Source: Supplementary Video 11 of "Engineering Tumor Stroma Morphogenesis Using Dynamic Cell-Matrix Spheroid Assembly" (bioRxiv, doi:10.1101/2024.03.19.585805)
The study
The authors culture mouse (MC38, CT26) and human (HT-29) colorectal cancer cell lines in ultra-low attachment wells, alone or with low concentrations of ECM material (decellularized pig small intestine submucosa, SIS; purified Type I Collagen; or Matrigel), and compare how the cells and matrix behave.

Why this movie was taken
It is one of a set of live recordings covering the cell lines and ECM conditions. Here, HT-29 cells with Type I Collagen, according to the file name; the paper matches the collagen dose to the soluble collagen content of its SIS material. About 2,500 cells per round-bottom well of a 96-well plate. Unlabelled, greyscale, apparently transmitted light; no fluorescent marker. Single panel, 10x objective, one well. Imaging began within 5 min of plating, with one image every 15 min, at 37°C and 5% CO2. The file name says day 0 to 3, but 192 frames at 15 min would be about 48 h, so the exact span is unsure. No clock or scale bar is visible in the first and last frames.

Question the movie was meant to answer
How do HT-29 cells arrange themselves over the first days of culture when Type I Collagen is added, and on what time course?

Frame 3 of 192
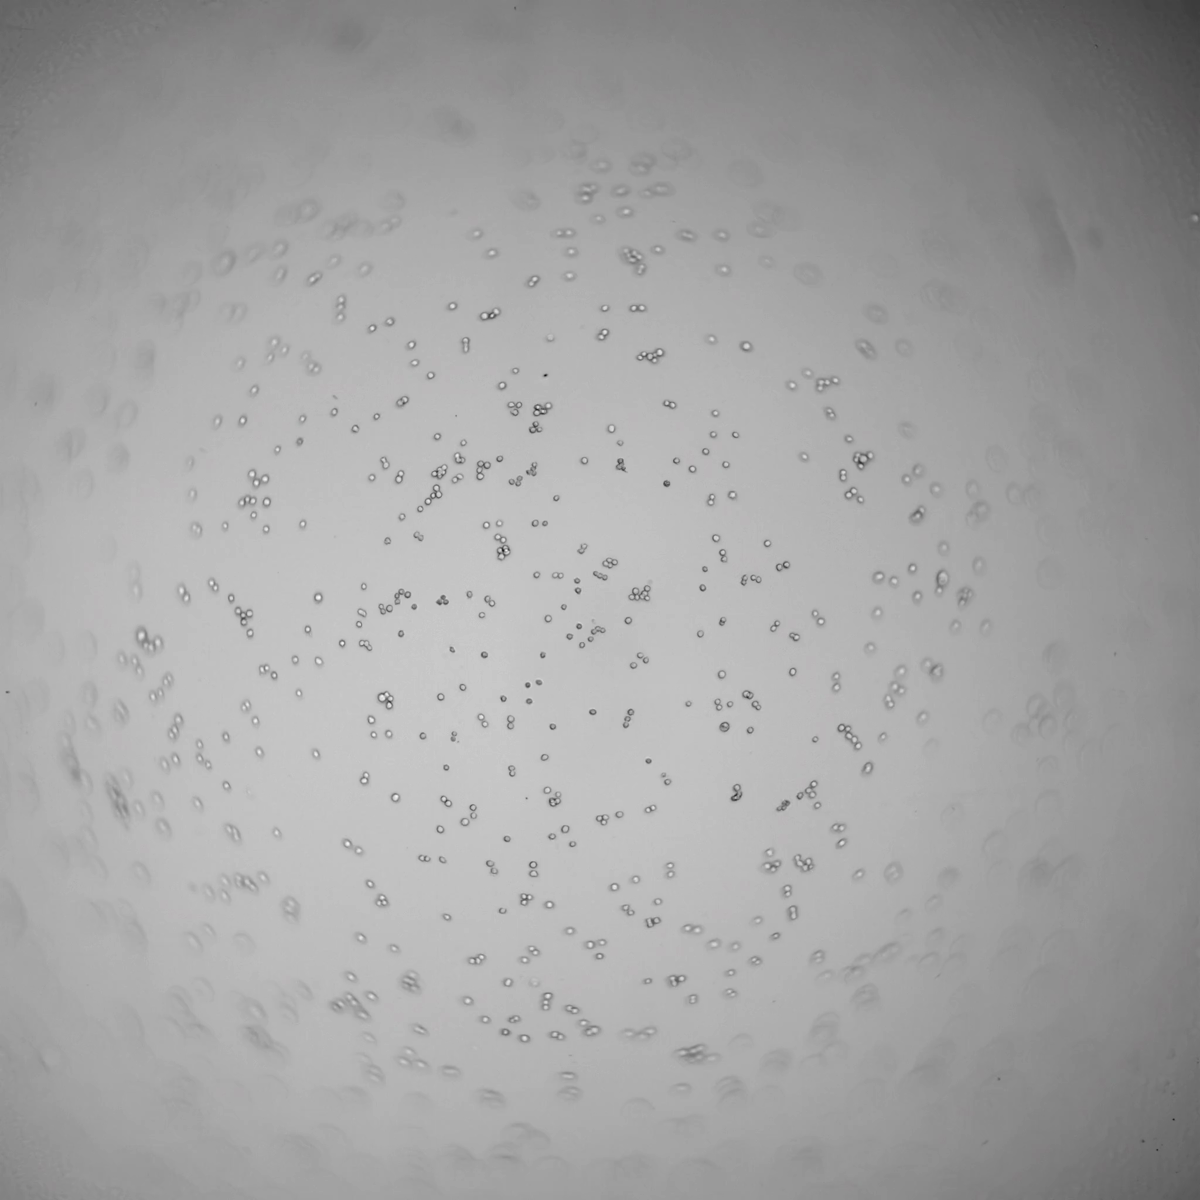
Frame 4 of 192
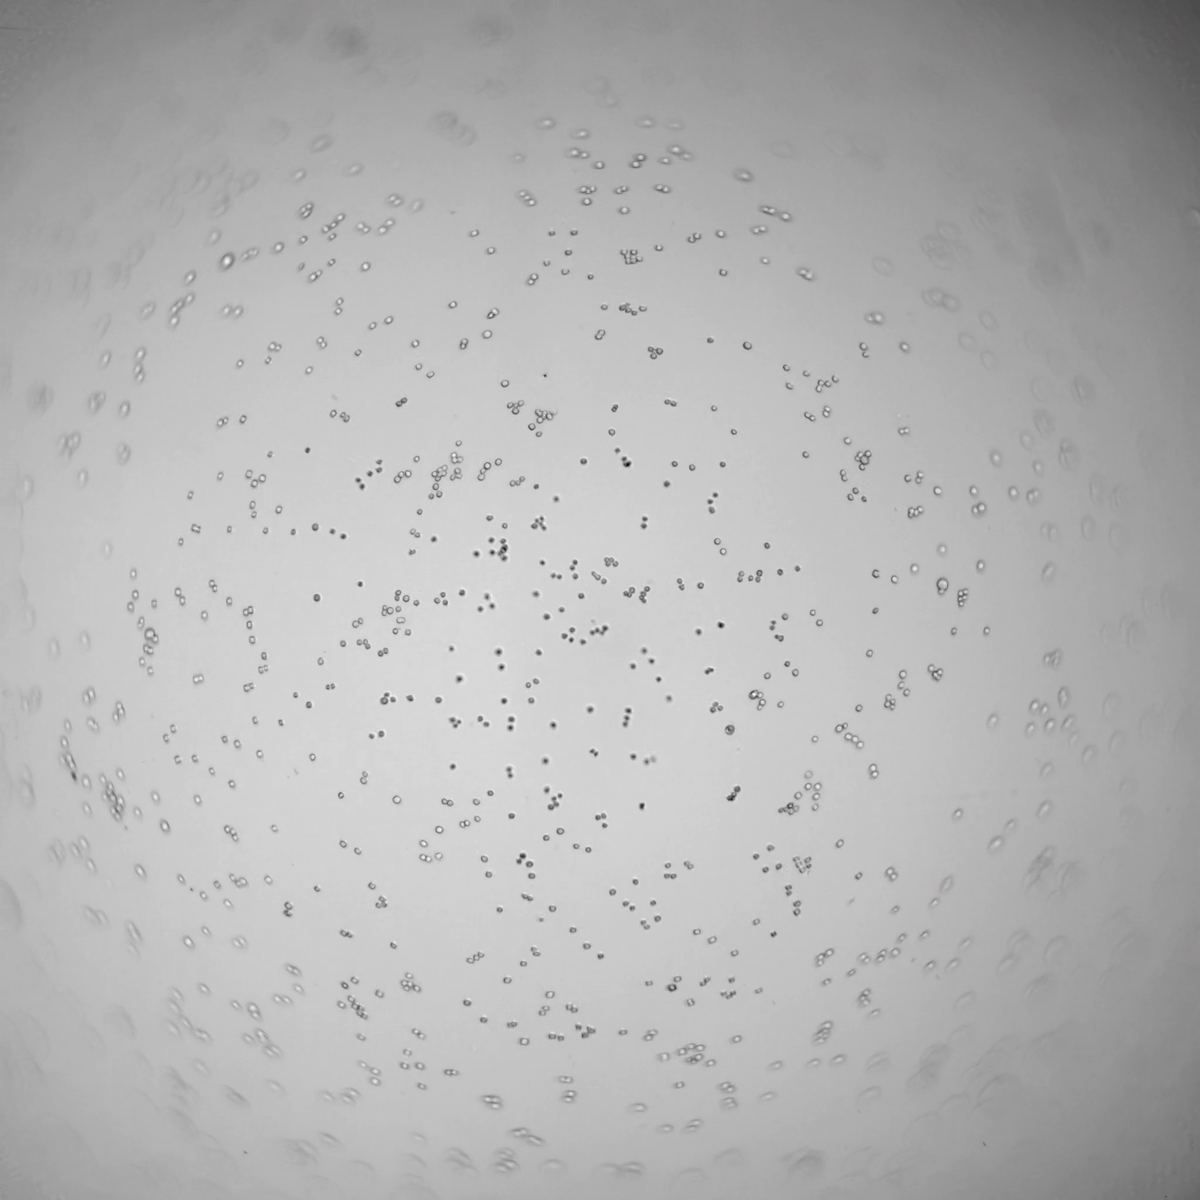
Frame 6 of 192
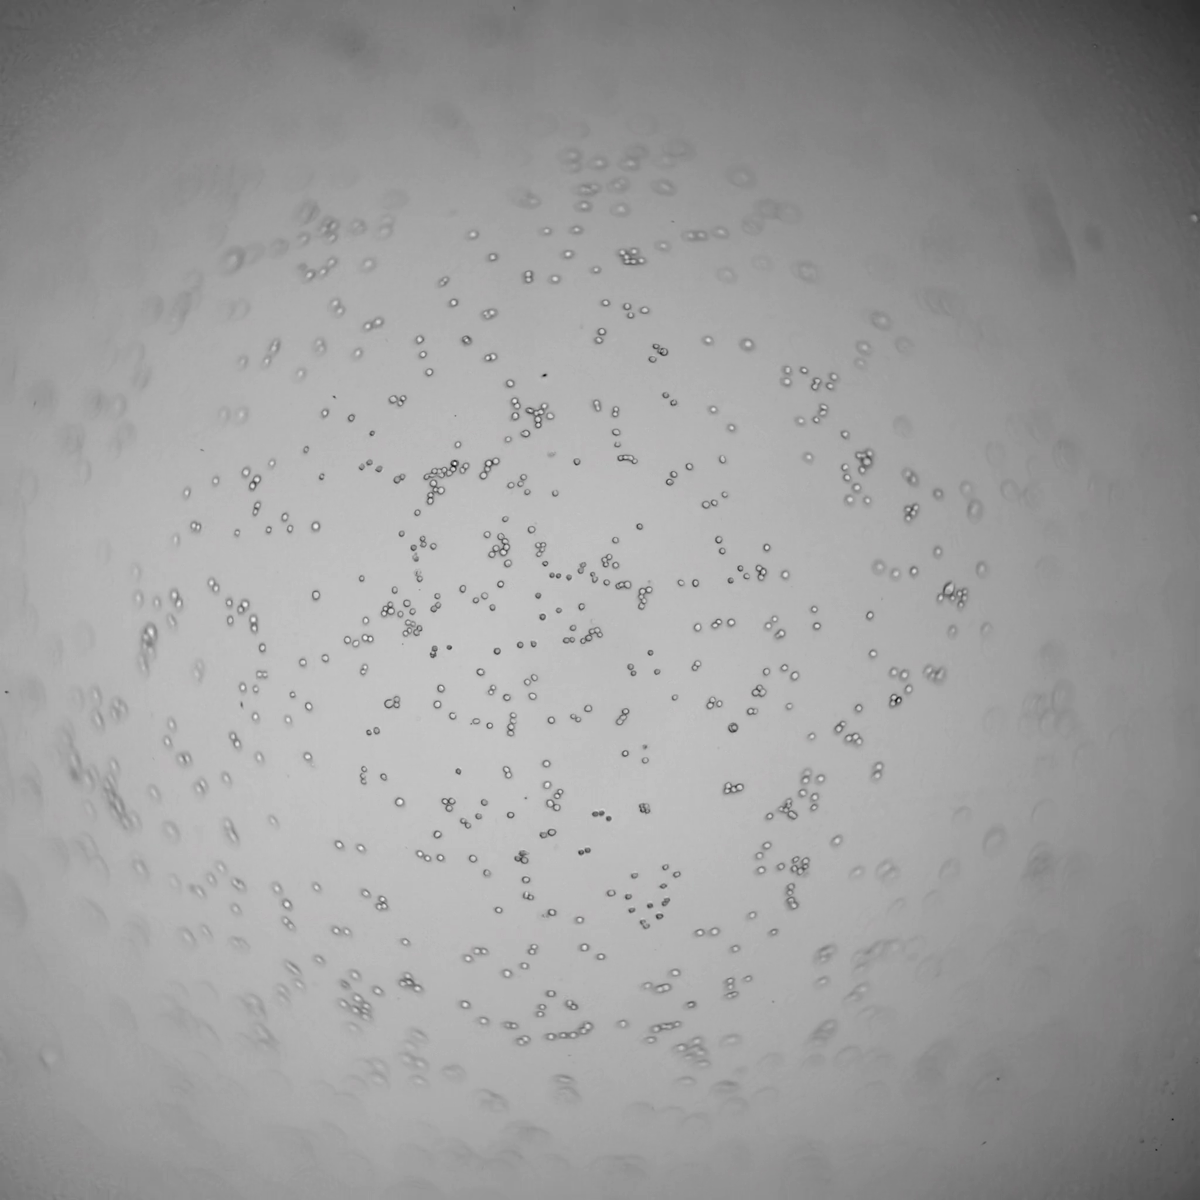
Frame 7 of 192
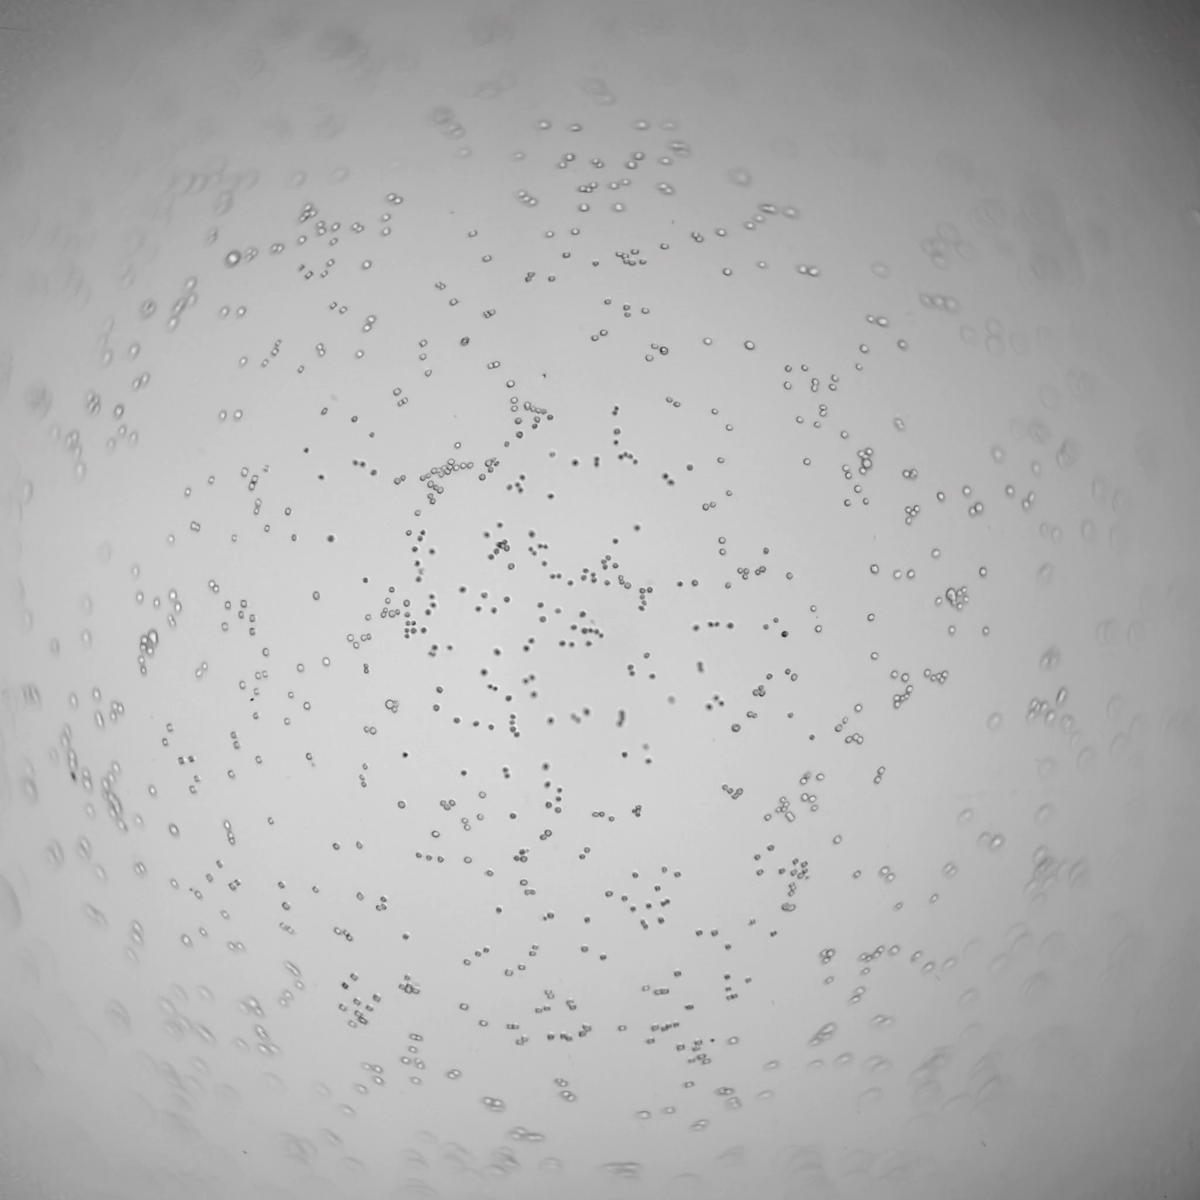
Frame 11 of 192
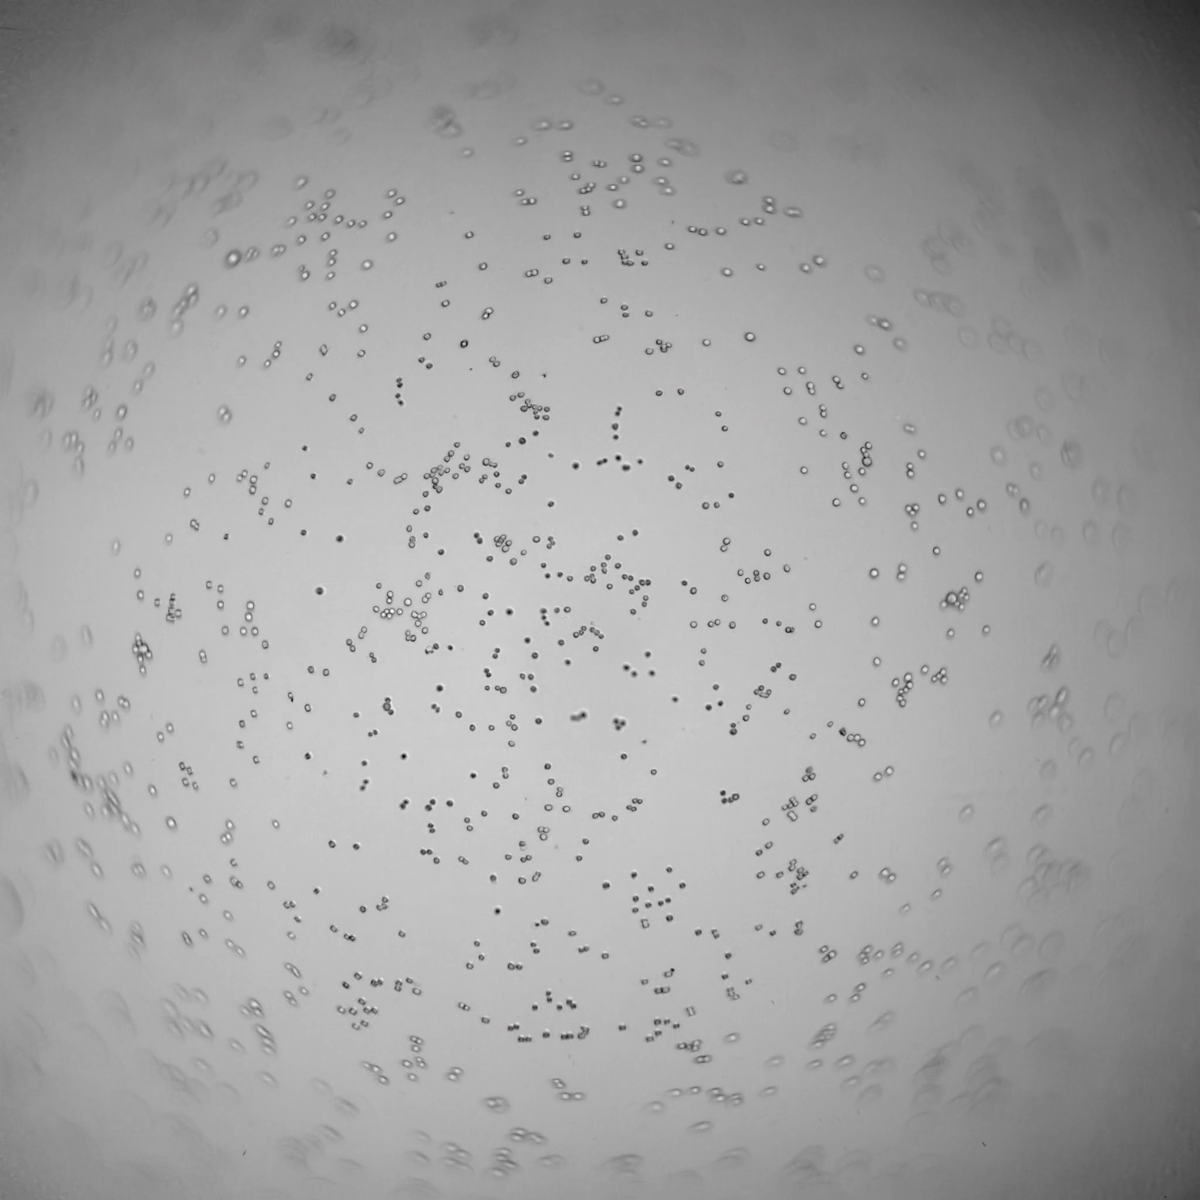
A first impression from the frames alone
HT-29 cells stay scattered on a non-adhesive slope for the whole recording when collagen is present. Seen: after the first frames, most cells and clusters keep their relative positions to the end. There is no slide to the base, no shared inward movement and no single spheroid, although local clusters compact and fuse, so the cells can adhere to each other. From the notes: in the study's collagen-free HT-29 well, cells gather centrally within about 30 min, so weak adhesion or a shallow slope explains this poorly. Inference: low-dose collagen forms a soft gel or a coating on the floor that pins cells before gravity gathers them, and HT-29 cells do not contract it. Collagen would then hinder assembly of a spheroid instead of promoting it. The restraint itself is invisible here.

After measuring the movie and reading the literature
Collagen stops HT-29 cells rolling together
In the one round-bottomed well filmed, human HT-29 colon cancer cells given a little type I collagen stayed close to where they landed and for about two days clumped only with near neighbours, whereas without collagen they collected at the bottom within about 30 minutes; the paper already reports that these cells do not make a single spheroid in collagen.

No test of mechanism is available: there is one HT-29 + collagen well, with no beads, labelled collagen or integrin blockade.

What is seen is clear. In that one well HT-29 cells do not gather at the base. The median radius of cell material is 375 px at frame 4 and 402 px at frame 192; an even spread gives 396. Of 173 objects, 168 were followed through frames 4-65 and moved about 10 px net; of 179, 176 were followed through 65-192 and moved 8 px. A stricter test was less tidy: 111 of 150 off-centre objects kept over the whole span, 14 px net, with slightly more moving in (31) than out (17). The cells are pinned loosely, not frozen. They are alive to one another: clusters fuse, compact and grow.

The same measures detect gathering in HT-29 alone, where median radius falls from 372 to 170 px by frame 3 and off-centre objects drop from 63 to 7 by frame 5. MC38 and CT26 in collagen and HT-29 in Matrigel also build a central mass. HT-29 with SIS is arrested early, but its clusters later travel.

The first reader's observation is confirmed and the interpretation partly supported. I favour HT-29 cells gripping collagen on the floor, since they adhere to collagen I within 10-30 min through alpha2beta1, faster than to laminin. Two results count against a purely HT-29 effect. Off-centre mouse cells in collagen also stall (69 of 73 and 120 of 125 kept, median 4.5 px), and the paper marks both mouse lines 'nf' in collagen at day 3. A very weak mesh that holds any cell is therefore a serious rival, despite negligible bulk stiffness and turbidity. Off-centre HT-29 cells in Matrigel also largely stall, so stalling alone does not identify collagen.

The scatter is not permanent in the paper: by day 7 there is a broad, holed disc (Fig. 2), C-shaped or lobed in section (S4h-i), and 25 ug/mL gives a single mass from day 5 (S3a). The authors note slower formation under imaging.

The main point is already in the source: HT-29 with collagen forms no single spheroid and higher dose inhibits it. What remains is timing: the failure begins at gathering, within the first images. That is a modest detail from one well, and its cause is untested.

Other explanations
1. Very weak collagen mesh or gel holds any cell: about 33% (raised after). For: stalled off-centre cells in 3 of 3 collagen wells; 'nf' at day 3 for both mouse lines; collagen rheology slightly above medium after 10-15 min and G'/G'' above 1 at about 18 min; by my estimate about 0.004 Pa holds one cell on a slope. Against: MC38 and CT26 cells still gathered early; no turbidity change and G' reported below 0.05 Pa; SIS did not gel yet arrested HT-29; arrest precedes 18 min. A race between rolling and setting could rescue this rival.
2. Well, batch or handling difference (tilt, mixing, plate movement): about 12%. For: one well; authors say imaging slowed formation. Against: Fig. 2 and S2c independently report no single HT-29 + collagen spheroid.
3. Collagen on the cells changes rolling or cell-cell adhesion, without a floor layer: about 8%. Against: isolated cells stay still.
4. Shallow slope, inherently weak cell-cell adhesion or dead cells: about 2%. Against: HT-29 alone gathers; scattered cells fuse and grow.

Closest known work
Nearest, opened: the source preprint itself, PMC11188064 (by DOI). Same: HT-29 + collagen makes no single spheroid, with a dose effect. Left as new: the failure is visible at the gathering step, from the first images, as a displacement measurement in one well.
PMC2374274 (opened): HT-29 adhesion to collagen I in 10-120 min through alpha2/beta1. Differs: coated standard plate, no bowl, no spheroid assembly.
PMC7968691 (not opened; search result): model of collagen density, migration and cluster size; differs in being a denser 3D matrix.
PMC12808481 (not opened; search result): collagen I coating supports colorectal spheroid formation.

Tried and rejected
Drift or registration as cause: rejected. Insensitive measure: rejected by HT-29 alone. 'Collagen blocks gathering in every line': rejected for the early mass, as MC38 and CT26 gather, though collagen does stall their stragglers. 'Restraint is specific to HT-29': weakened by checks. 'Stalling is specific to collagen': weakened by Matrigel stragglers. Swapped collagen and Matrigel movies: unlikely, since the text says Matrigel gives rapid local clustering in video 12; not excluded. In HT-29 alone too few off-centre objects remained after frame 5 (7, then 6) to track; five of those six were kept in frames 9-17 and were nearly still, and may be debris. A check returned nothing and was replaced by checks. Searches 28 and 37 found no match.

